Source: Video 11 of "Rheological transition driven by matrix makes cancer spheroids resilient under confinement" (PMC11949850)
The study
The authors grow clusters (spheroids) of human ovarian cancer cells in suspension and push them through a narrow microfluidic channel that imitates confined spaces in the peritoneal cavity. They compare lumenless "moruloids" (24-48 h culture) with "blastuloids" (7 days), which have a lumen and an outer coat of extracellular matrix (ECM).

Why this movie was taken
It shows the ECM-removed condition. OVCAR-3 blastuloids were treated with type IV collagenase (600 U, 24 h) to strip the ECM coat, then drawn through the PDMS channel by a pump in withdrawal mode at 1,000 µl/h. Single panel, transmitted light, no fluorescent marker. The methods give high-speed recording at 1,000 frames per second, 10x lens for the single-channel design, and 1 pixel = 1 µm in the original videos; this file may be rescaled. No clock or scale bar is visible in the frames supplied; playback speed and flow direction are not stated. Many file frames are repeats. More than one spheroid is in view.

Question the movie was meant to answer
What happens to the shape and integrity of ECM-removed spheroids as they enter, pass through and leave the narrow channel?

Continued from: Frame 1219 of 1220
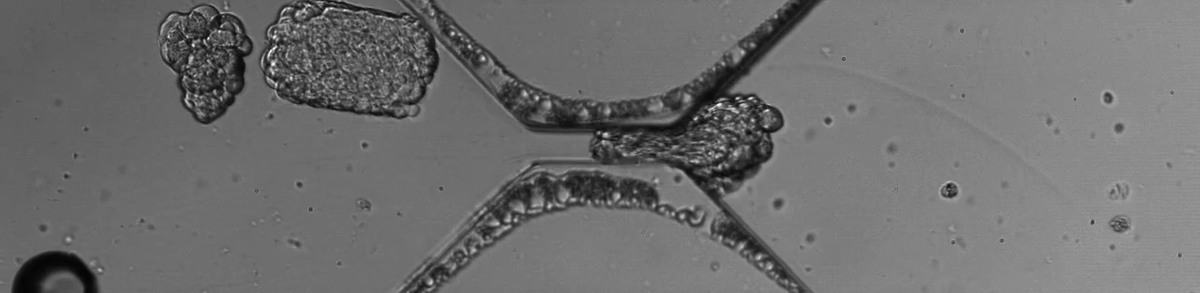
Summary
OVCAR-3 clusters behave here like soft, cohesive tissue. Suction draws cells into the channel, while adhesion, probably cadherin-based, keeps neighbours joined. Cell elongation, neighbour slippage and wall friction probably set the pace. Times are file frames; real time cannot be recovered.

From frames 1 to about 1042, the first spheroid creeps in. It slows about twentyfold to a minimum near 430–583, then speeds up again. Its tip outruns its rear, and cells in the tongue become lengthwise streaks while rear cells stay rounded. From about 547 the leading end releases fine strands in pulses, ending in granular debris (about 964). By 1042 the rear narrows, and by 1153 leading cells bulge beyond the exit. It slides at nearly constant length to 1189, shortens from 1201 and shoots out at 1204, leaving material on both walls. By 1207 the channel is empty, the walls are bare and the neighbouring clusters have been displaced, probably by a burst of flow. A second spheroid has plugged the inlet by 1210 and lengthens, slowing, until 1219, when the movie ends mid-passage. No lumen is evident in any cluster, as expected from earlier work, in which collagenase IV removed the coat, the lumen and the smooth contour (PMC8358442).

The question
The movie answers partly. Entry is clear: ECM-removed spheroids stretch into a tongue with aligned cells and stay continuous (1–1042 for the first, 1210–1219 for the second). During passage the main body spans the channel without tearing (1153–1201), but its surface is not perfectly preserved: strands and debris leave the tip, and a wedge, a lump and a thin lining stay on the walls until the burst. Some of this may come from a free clump captured at the rear (about 268), so loss of the spheroid's own cells is possible but unproven. Exit is only partly shown: cells widen beyond the channel and the body shortens by about a sixth (1153–1204), but it is still elongated and blurred when last identified. The blunt cluster seen later is too large to be it and is probably the large cluster present from the start, so final recovery and integrity remain unproven. Coat removal is not visible without a marker. In the companion movies a coated OVCAR-3 blastuloid enters with a visible lumen, whereas a moruloid enters as a solid, streaked mass like the spheroids here; settings may differ, so speeds cannot be compared.

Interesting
1. Entry slows, then gives way to abrupt release (1–1207). The early slowing resembles the elastic-then-viscous creep of other aspirated spheroids (PMC10045894); the wide rear may limit entry, with wall friction dominating afterwards. The sequence is clear, the mechanism moderately likely. Record pressure and flow in real time, vary wall coating, and inhibit myosin with blebbistatin.

2. Strands leave the tip in pulses (about 547, 760, 885 and 930–964) and drift away, slowing outside the channel as loose material in leaking fluid would. Together with the wall residue (about 1024–1204), they suggest that confinement strips soft material from coat-free spheroids. It could be digested matrix, DNA, cell contents or debris from the captured clump. The release is clear, its identity uncertain. Label membrane, collagen IV, laminin and DNA, add a viability dye and DNase, and compare coated spheroids.

3. The teardrop cluster keeps its taper and the large cluster its straight side (1–1204), and clusters probably the same keep these features after the burst (1213–1219). Their cells may be jammed, or tension too weak to round them over this time; either shape could predate the channel. The persistence is clear, the cause uncertain. Track clusters before and long after passage, with labelled nuclei and actin, with and without collagenase.

